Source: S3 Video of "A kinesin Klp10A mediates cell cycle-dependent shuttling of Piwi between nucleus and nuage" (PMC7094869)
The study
The authors study the piRNA pathway, which protects the germline from transposons, in the dividing germ cells of the Drosophila melanogaster testis (germline stem cells and spermatogonia). They follow pathway proteins such as Piwi through the cell cycle and test the role of the microtubule-depolymerizing kinesin Klp10A.

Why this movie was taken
It is the wild-type recording, with a klp10A-knockdown movie as its counterpart. Testis tips were dissected and imaged live on a confocal microscope. Green is GFP-Piwi; red is mCherry-α-Tubulin, which reports microtubules. The caption calls the filmed cell a germline stem cell; a related figure legend says spermatogonia. Neighbouring cells are also in view, and somatic nuclei carry Piwi too. Single panel. Z-stacks of 8–12 steps, 0.5 µm apart; time 0 is the first frame, in anaphase. The printed clock runs from 00:00 to 39:02, apparently min:sec. Frames in which Piwi-positive somatic nuclei moved into focus were removed by hand, so there may be jumps. Scale bar 5 µm (first frame).

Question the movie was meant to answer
From anaphase onward, where is the Piwi signal in the dividing cell, does it change, and how does it relate to the microtubules?

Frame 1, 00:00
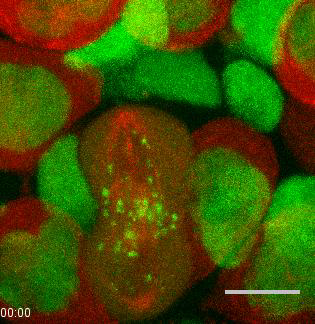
The Drosophila testis tip houses germline stem cells and spermatogonia wrapped by somatic cells. In germ cells, Piwi loaded with piRNAs is known to work in the nucleus, where it recognises nascent transposon transcripts and directs their silencing through repressive chromatin. The interphase neighbours fit this: GFP-Piwi fills their nuclei while tubulin stays in the surrounding cytoplasm. The bright Piwi-positive nuclei with little tubulin around them are probably somatic.

Mitosis disrupts that arrangement, because the nucleus loses its barrier and must be rebuilt in two daughters. The movie asks where Piwi goes meanwhile, and provides the baseline for losing Klp10A, a kinesin-13 that removes tubulin from microtubule ends.

The central cell is in anaphase, elongated and beginning to narrow at its equator, with microtubules focused at both poles and others running through the midzone. Its Piwi is no longer nuclear: a weak pool is spread through the cytoplasm, and dozens of discrete foci crowd the central spindle, with only a few nearer the poles. Chromosomes are unlabelled, but most foci lie where the segregating chromatids should already have left, so they are unlikely to be mainly chromatin-bound. Their overlap with microtubules suggests association, though one frame cannot separate binding from trapping between the spindle fibres.

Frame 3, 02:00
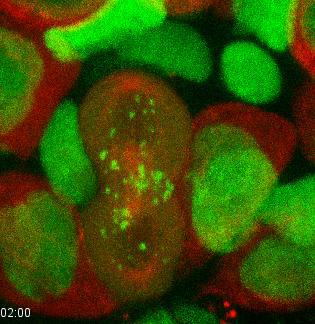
The germ cell moves from anaphase toward telophase, and its Piwi stays outside the daughter nuclei. The cell lengthens slightly and its waist tightens, probably through an actomyosin ring, which is unlabelled here. In other animal cells, central-spindle microtubules help direct that ring. Here they draw into a denser bundle through the waist, while the polar microtubules broaden into caps.

Beneath each cap, a zone poor in tubulin becomes clearer, probably marking the separated chromosomes. Diffuse Piwi has not built up there, so nuclear import has probably not resumed.

Most Piwi foci persist for these two minutes around the midzone bundle. Some sit at its edges rather than on its densest part, which fits loose association or trapping as well as direct binding. The foci near the waist look somewhat more clustered, perhaps because the space is narrowing. A few lie in or beside the tubulin-poor zones, so a small chromatin-associated fraction remains possible.

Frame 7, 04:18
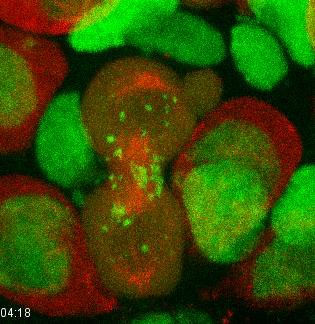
The germ cell's cleavage furrow keeps closing, narrowing the waist by roughly a third and squeezing the central-spindle microtubules into a compact bundle, brightest on either side of the division plane. Piwi foci are gathered with it: those at the waist now form tight clusters on and beside the bundle, while scattered ones remain in both halves. Because crowding follows constriction, confinement could explain it without active transport, though binding to microtubules remains possible.

From 02:34 a rounded bulge swells from the side of one forming daughter. It carries the same mix of weak Piwi and tubulin as the dividing cytoplasm, without foci, so it is probably a bleb. In other dividing cells, blebs release pressure where the cortex weakens during cytokinesis; a cell part moving into focus is the alternative.

Diffuse Piwi still has not concentrated in the presumed chromosome zones under the polar microtubule caps, so nuclear import is not yet evident.

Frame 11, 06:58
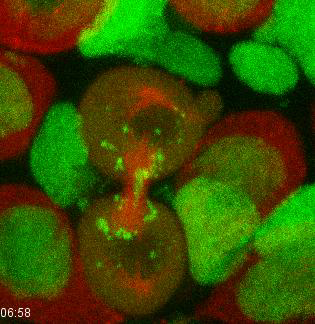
The germ cell brings its furrow in fast, more than halving the waist so that only a slim neck joins the daughters. The central-spindle microtubules are compressed into one rod that fans out on either side. Male germline cells usually stop short of full separation here, but that cannot be judged yet.

Piwi foci follow this reshaping: those in the neck merge into a streak running along the rod, while others now sit as larger clusters in the daughters, around the bundle's splayed ends and facing the chromosome zones. Squeezing from the neck could explain this, but the lengthwise streak modestly favours microtubule association. The clusters just off the fibres still allow passive crowding.

Each chromosome zone is now darker and better outlined, with less tubulin and diffuse Piwi than the cytoplasm. Compact chromatin or a re-forming envelope probably excludes both, so Piwi import has still not visibly begun.

The side bulge shrinks back toward the daughter, which supports a retracting bleb, although a focus shift could contribute.

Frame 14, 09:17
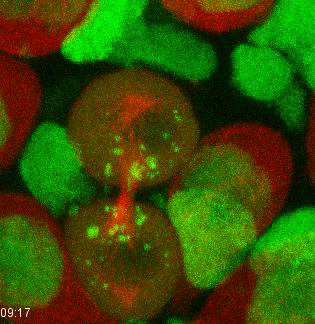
The germ cell's neck keeps thinning and is now being emptied of Piwi. As the central-spindle rod narrows with it, the lengthwise Piwi streak shortens toward one daughter and rounds up into a cluster at that daughter's mouth, leaving the middle of the bridge mostly tubulin. Squeezing by the closing furrow could explain this, as could movement along microtubules; a focus shift may exaggerate it.

Other Piwi foci persist in both daughters. Many elongated groups near the bundle's ends have become rounder, separate bodies, some away from bright fibres. This weakens the earlier case for stable microtubule binding and suggests that the foci can release or coalesce, though material properties cannot be judged here.

The polar microtubules gather into compact wedges, probably around the centrosomes. The chromosome zones remain poor in diffuse Piwi, so nuclear import is still not evident. The side bulge is fully absorbed and the daughter's outline smooth, supporting a retracted bleb.

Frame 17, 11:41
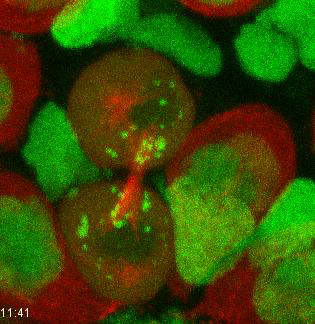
The germ cell is finishing ingression while its spindle is remodelled. The neck narrows slightly and tubulin is now pinched at the division plane, with the bundle splaying into each daughter, so the central spindle is probably maturing into the bridge's microtubule core. The polar wedges hold until about 10:26, then become softer, rounder patches, suggesting that polar spindle microtubules are disassembling or reorganising around the centrosomes; Klp10A could contribute but is not visible.

Piwi remains largely out of the pinched bridge. Its foci gather on the splayed bundle in one daughter and along its sides and tip in the other, while several others lie away from bright fibres, so association remains partial. A rounded focus from 09:17 becomes lobed and then elongated, and the cluster at the other daughter's mouth resolves into several bodies. This corrects my emphasis on rounding: these are probably changeable groups of smaller granules.

The chromosome zones exclude tubulin more sharply, yet faint Piwi there has not risen above cytoplasmic levels. The envelope may be re-forming, but import remains unproven.

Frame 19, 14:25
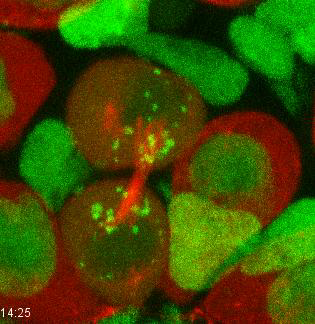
The daughters are rebuilding their nuclei. Between 12:15 and 14:25, the tubulin-poor chromosome zones in both become larger and rounder, probably through chromatin decondensation and growth of a sealing envelope that excludes tubulin. The focal plane also shifted, as the neighbouring germ cell's changed nuclear profile shows, so the exact growth is uncertain. The zones now hold weak, even Piwi, about cytoplasmic level or below and far from the interphase neighbours' filling. Import may be starting but is not demonstrated.

Most Piwi foci remain outside these nuclei, on their bridge-facing sides. One daughter's lateral group splits by 12:15 and then lies closer to the bundle, supporting changeable clusters. A few foci overlap the other daughter's nuclear zone, but could lie above or below it.

The bridge microtubules now form a more continuous rod, less splayed in one daughter but fanned into strands among the foci in the other. The polar patches shrink, consistent with continuing spindle disassembly. The bridge persists, still largely free of Piwi foci.

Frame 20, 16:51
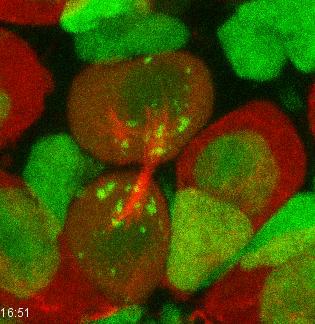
The daughters begin to take diffuse Piwi back into their rebuilding nuclei while most Piwi granules stay in the cytoplasm. Both nuclei now hold roughly 15–20% more diffuse signal than the cytoplasm around them, where the two were equal at 14:25, so import has probably started in both; the level is still far below interphase nuclei.

In one daughter the tubulin-poor nucleus is rounder and now clear of foci; several lie around its margin instead. This suggests that the foci overlapping it at 14:25 were above or below it, although granules could also have moved. The other nucleus looks smaller and less distinct, but somatic nuclei have also shifted, so a focal change is likelier than shrinkage.

Piwi foci also separate from the bridge bundle: one daughter's lateral group now forms a compact cluster well away from it, and the other's side group becomes a more distant pair. Others remain among the splayed fibres, so microtubule association is partial and probably reversible.

One polar patch becomes a strand running toward the bridge side, perhaps early interphase microtubule regrowth, while the other fades further. The microtubule-filled bridge persists with a narrow waist.

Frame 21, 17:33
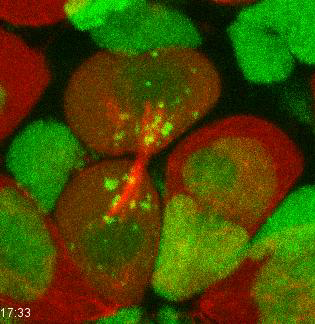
The daughters keep refilling their rebuilding nuclei with Piwi, while the granules remain mobile in the cytoplasm. Diffuse Piwi in both nuclei climbs to about 1.3 times the cytoplasmic level within 42 seconds, and their tubulin stays about half that of the cytoplasm, as a sealed envelope importing selectively would give. The rise in both nuclei together makes a focus effect less likely.

The nucleus that looked small at 16:51 is now large, round and sharply tubulin-poor, whereas its sister's has become less distinct. Neighbouring nuclei also change profile, so a shift in focal plane explains much of this, supporting my earlier reading that the first nucleus had not shrunk.

The Piwi clusters that had separated from the bridge bundle now lie closer to it in both daughters, and one daughter's pair appears as a single compact body. My previous note gave too much weight to their separation: they may come and go, or simply be seen at another depth. Other foci still line the bundle's sides and its end facing the nucleus, so partial association holds. A small focus overlapping the less distinct nucleus could lie above or below it.

The microtubule-filled bridge persists, while the nearby strand in one daughter fades.

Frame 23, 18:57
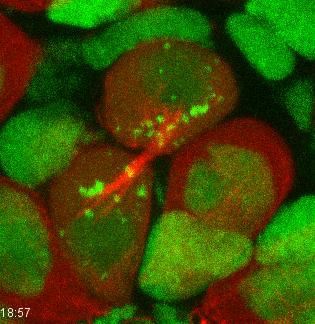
The daughters pivot about their still-intact bridge while their nuclei go on gaining Piwi. Diffuse nuclear Piwi reaches about 1.6 times the cytoplasmic level in both, roughly four-fifths of the level in the adjacent interphase germ cell, so import is well under way. The microtubule bundle swings to a more oblique angle and one daughter rounds up as neighbouring somatic nuclei also change profile, so tissue movement or a focal shift probably contributes to the turn.

The swing offers a test of Piwi's microtubule association. In one daughter, a focus near the bridge and another at the bundle's nuclear end keep their places on it as it turns, which supports attachment, though the surrounding cytoplasm could carry them along. The lateral cluster there breaks into several bodies by 18:15, then regroups as a lobed chain against the bundle. In the sister, a similar bright group leaves the bundle's side and forms a compact chain nearer the cell edge. Some granules thus appear anchored while others move and regroup.

A few small foci still overlap the sister's nucleus; whether they are inside remains unresolved.

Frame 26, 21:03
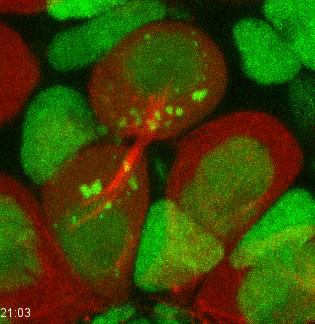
The daughters continue to take Piwi back into their nuclei. Diffuse nuclear Piwi is now about 1.6 and 2 times the cytoplasmic level in the two cells and close to the level in the adjacent interphase germ cell, though far below the bright somatic nuclei. The diffuse cytoplasmic signal in the daughter with the large cluster falls as its nucleus fills, which favours transfer of existing Piwi over new synthesis alone.

Most Piwi granules remain cytoplasmic. The distinct foci over the sister's nucleus largely disappear by 20:21, leaving a faint central speck and tiny foci along its margin. This favours most having been above or below the nucleus, although dispersal is possible.

The bridge bundle keeps turning and becomes thinner and curved. In one daughter it splits into strands, one passing along the nucleus with small foci on it; the foci within the bundle near the bridge also keep their place, supporting local attachment. By contrast, that daughter's large cluster compacts, then opens into two lobes beside the bundle, while the sister's chain condenses near the cell edge, away from bright fibres.

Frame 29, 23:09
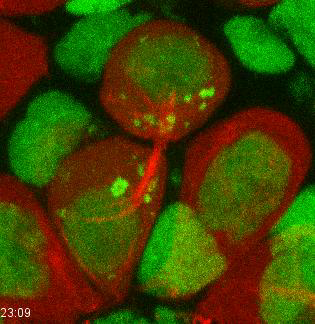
Both daughters' nuclei now hold more than twice the diffuse Piwi of their cytoplasm and match the adjacent interphase germ cell, while tubulin stays largely excluded, as expected if a sealed envelope imports selectively. Nuclear signal rises through 22:27 and 23:09; the bright somatic nuclei remain well above it, and a focal shift may add to the apparent nuclear growth.

Import does not visibly consume the granules. In one daughter the two-lobed cluster becomes a single compact body by 22:27, resting at the nuclear edge, while the sister's chain near the cell edge loosens into separate bodies.

The foci I took as anchored now leave the bundle: the one near the bridge moves to its flank, and the one at its nuclear end ends up beside it. Attachment is therefore weaker or more reversible than I suggested. The bundle swings more upright and still fills the narrow bridge, its far end curving across the nucleus, probably over or under it.

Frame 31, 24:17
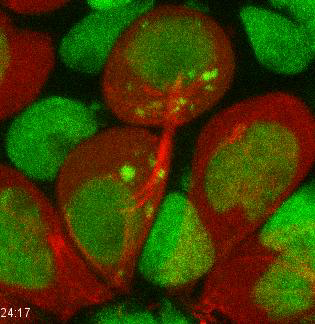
Both daughters continue to enrich Piwi in their nuclei, mainly by clearing it from the cytoplasm. The nuclei hold about 2.6 and 3 times the cytoplasmic level, up from just over 2 at 23:09, as the diffuse cytoplasmic signal drops. The nucleus beside the large single cluster now has a smooth outline. Nuclear Piwi matches the level in the adjacent interphase germ cell, though it stays far below the bright, probably somatic nuclei. Continuing import is the likeliest cause, although focus still drifts.

The large cytoplasmic granules persist, so refilling does not visibly depend on their dissolving. That compact cluster stays beside its nucleus, and the sister's bright chain remains near its cell edge.

The bridge bundle still joins the daughters, but its far end no longer crosses the nucleus: it shortens and frays at the nuclear margin, through disassembly or a change in depth. In the sister, microtubules fan into clearer strands, one reaching toward the bright chain. A focus beside the bundle at 23:35 appears on it by 24:17, in keeping with transient contact or overlap in depth rather than stable anchoring.

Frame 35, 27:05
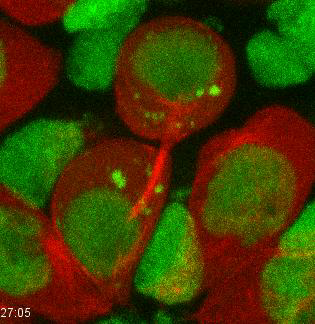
Both daughters keep their restored nuclear Piwi, with rounder, smoother nuclei but no obvious further rise, so import may be slowing or balanced by export. Focus drift could hide a small gain.

The cytoplasmic granules still rearrange beside these filled nuclei. In the sister, the bright chain compacts by 25:41 at the tip of a microtubule strand fanning from the bridge and is still there at 26:23. By 27:05 the strand is no longer distinct and two rounded bodies sit near the nuclear edge. This is the clearest granule–microtubule contact in the sister lately, but it lasts only a minute or so and shows no directed transport. In the other daughter, the compact cluster elongates and becomes lobed away from bright fibres, while a focus leaves the bundle, touches its flank at 26:23 and separates slightly again.

The bridge bundle persists. Its far strand reappears along the nucleus until 26:23, then is lost from view, so the shortening I noted at 24:17 was not lasting disassembly.

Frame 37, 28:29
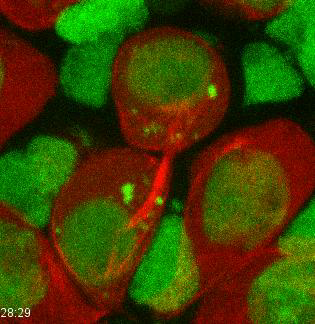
Both daughters hold their nuclear Piwi steady, with no clear gain in the diffuse signal, so import and export may be near balance. Fine fibres now seem to cross one nucleus and the other looks more mixed with tubulin. The plane has probably moved toward cytoplasmic microtubules over or under the nuclei, because neighbouring somatic nuclei change profile too.

The cytoplasmic Piwi granules persist beside these filled nuclei. In the sister, the larger of the two bodies lengthens by 27:47 while the smaller dims and is lost by 28:29, through merging, dispersal or a move out of focus. The survivor stays at the nuclear edge, away from bright fibres. In the other daughter, the lobed cluster now nearly touches its nucleus, and the focus that had separated from the bundle regains its flank, another brief, reversible contact.

The bridge bundle broadens and its far strands reappear along the nucleus, so their loss at 27:05 was probably a change in depth. The daughters remain connected.

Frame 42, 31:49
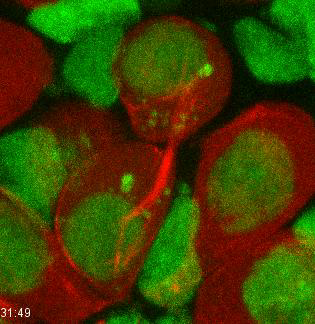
Both daughters keep their nuclear Piwi without a clear further rise, while their cytoplasmic granules keep pairing and separating and one begins to lose Piwi. In the sister, the smaller body lost at 28:29 is back beside the larger one by 29:01, so it was probably hidden or out of focus rather than dispersed. The two draw close, part again by 30:25, then overlap at 31:49 without clearly fusing. A microtubule strand fanning from the bridge now reaches this pair along the nuclear edge, much like the contact at 25:41, so granules may meet fibres repeatedly, still with no sign of directed transport.

In the other daughter, the large cluster becomes more compact and loses about a quarter of its Piwi signal while still away from bright fibres. The nuclei do not dim with it, so bleaching alone is unlikely; gradual release or a focus shift could explain it. The focus on the bundle's flank fades into small, dim foci beside it, through splitting or a change in depth, so that contact was again temporary.

The bridge bundle persists, and its far end now bends sharply at the nuclear margin into forked strands that last through the interval, probably running over or under the nucleus.

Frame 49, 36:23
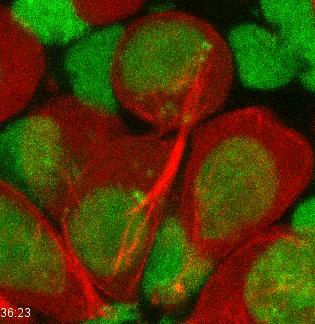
The daughters hold their nuclear Piwi without a clear gain, while their large cytoplasmic granules lose about half of their Piwi signal and come closer to microtubules. In one daughter, the compact cluster continues to dim before it reaches the fibres; between 33:13 and 33:55 it drops abruptly in brightness as it arrives where the bridge bundle forks at the nuclear margin, and it stays near the fork through 36:23. Capture by microtubules with release of Piwi could explain this, but so could drift, crowding between bundle and nucleus, and a change in depth. Because the loss began away from the fork, visible contact there cannot be its only cause.

In the sister, the bright pair shrinks and moves along the nuclear edge, farther from the bridge, ending as small foci strung beside a microtubule strand. The bridge fibres there gather into a thicker strand pointing toward them, although tubulin brightens across the whole field from 33:55. Dispersal or splitting is plausible. Piwi dims across the whole field only at 36:23 and slightly, so bleaching explains little of the earlier loss; Piwi released from such small bodies would barely register in a nucleus.

Fewer small granules are visible near the sister's bridge mouth, but one lies on the bundle there. The microtubule-filled bridge still joins the cells.

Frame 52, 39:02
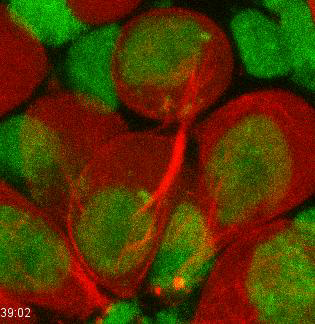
Both daughters end the movie with nuclear Piwi restored and steady at about the level of neighbouring germ cells, and with little diffuse Piwi left in the cytoplasm, while a remnant of granular Piwi stays cytoplasmic. Refilling therefore did not require every granule to dissolve.

In one daughter, the compact cluster stays at the bundle's fork on the nuclear margin, dimming at 37:47 but still present at 39:02. This longer stay favours tethering or trapping there over brief contact. In the sister, the string of foci reduces to one small body at the nuclear edge. The microtubule strand pointing toward it fades, yet the body stays put, so that strand is probably not its only anchor. Weak granules also persist on and beside the bundle at the sister's bridge mouth.

The forked strands bend and partly disconnect from the bundle, through remodelling or a depth change, since neighbouring cells also shift. The microtubule-filled bridge remains intact about 39 minutes after the first anaphase frame. In other work, spermatogonia furrow but do not abscise [PMC8870657], so this fits the lineage.

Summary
In interphase germ cells, Piwi is mainly nuclear; in other work, piRNA-loaded Piwi there silences transposons [PMC7861614]. Mitosis interrupts this arrangement, and the daughters must rebuild it. In anaphase (00:00), weak diffuse Piwi fills the dividing cell and dozens of foci crowd the central spindle. As the furrow closes, the microtubules compact into a bridge bundle. Piwi foci briefly form a streak along it (06:58), then leave the neck (09:17) and collect on both sides.

The nuclear zones exclude tubulin and hold only about 0.7 of the cytoplasmic Piwi level at 06:58. The two levels become equal at 14:25. Nuclear Piwi then rises in both daughters together: about 1.2 times cytoplasm at 16:51, 1.6 at 18:57 and over 2 at 23:09, when it matches the adjacent germ cell. It is near a plateau by 27:05, most likely through renewed import, as the diffuse cytoplasmic pool drains. Meanwhile, cytoplasmic granules cluster, separate and make temporary contacts with microtubules, and from about 29:00 the largest lose Piwi. Few remain by 39:02, one at the bundle's fork beside a nucleus. The bridge persists throughout, as expected in a lineage whose spermatogonia do not abscise [PMC8870657].

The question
The movie answers location and timing clearly, but the microtubule relationship only partly. Piwi is cytoplasmic in anaphase, with foci concentrated among central-spindle microtubules (00:00). Foci then gather along and around the bridge bundle (06:58–18:57), while diffuse Piwi returns to both nuclei (16:51–27:05) with granules still outside. Granular Piwi then declines, leaving fewer and dimmer bodies at 39:02.

Overlap with microtubules is frequent but incomplete and changeable: several large clusters sit away from fibres (16:51, 27:05), and one begins to dim there before reaching the bundle's fork (31:49). Binding, crowding and overlap in depth cannot be separated here. Klp10A is unlabelled and unperturbed, so its role needs the knockdown recordings. Focus drift, small whole-field brightness steps (tubulin at 33:55, Piwi at 36:23) and removed frames limit intensity comparisons.

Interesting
1. Nuclear zones exclude tubulin from about 05:54, yet Piwi does not exceed cytoplasm until 16:51. Piwi import may require a later step than tubulin exclusion, such as full envelope sealing, import competence or release from a cytoplasmic anchor. The lag of roughly ten minutes is measured; its cause is a guess. Imaging Piwi with an NLS reporter and an envelope marker would test it.

2. Nuclei refill while granules are still bright, and the granules lose Piwi later, so the diffuse pool probably supplies most of the nucleus. The granules are probably nuage: in the study's wild-type companion (S1 Video), Piwi foci overlap Vasa through division, then Piwi leaves while Vasa bodies remain (18–34 min). In the Klp10A-knockdown companion (S2 Video), Piwi stays at Vasa bodies at 35 min although nuclei partly refill. This suggests that Klp10A promotes Piwi's release rather than nuage breakdown; how it does so is open. Photoconverting granular Piwi would show whether it enters the nucleus.

3. The bridge bundle persists at 39:02, and from 29:01 its far end forks along one nucleus. It may help position the nucleus or organise interphase microtubules. Persistence is certain; nuclear contact is not, because of depth. Super-resolution imaging with an envelope label, then laser cutting of the bundle, would test this.

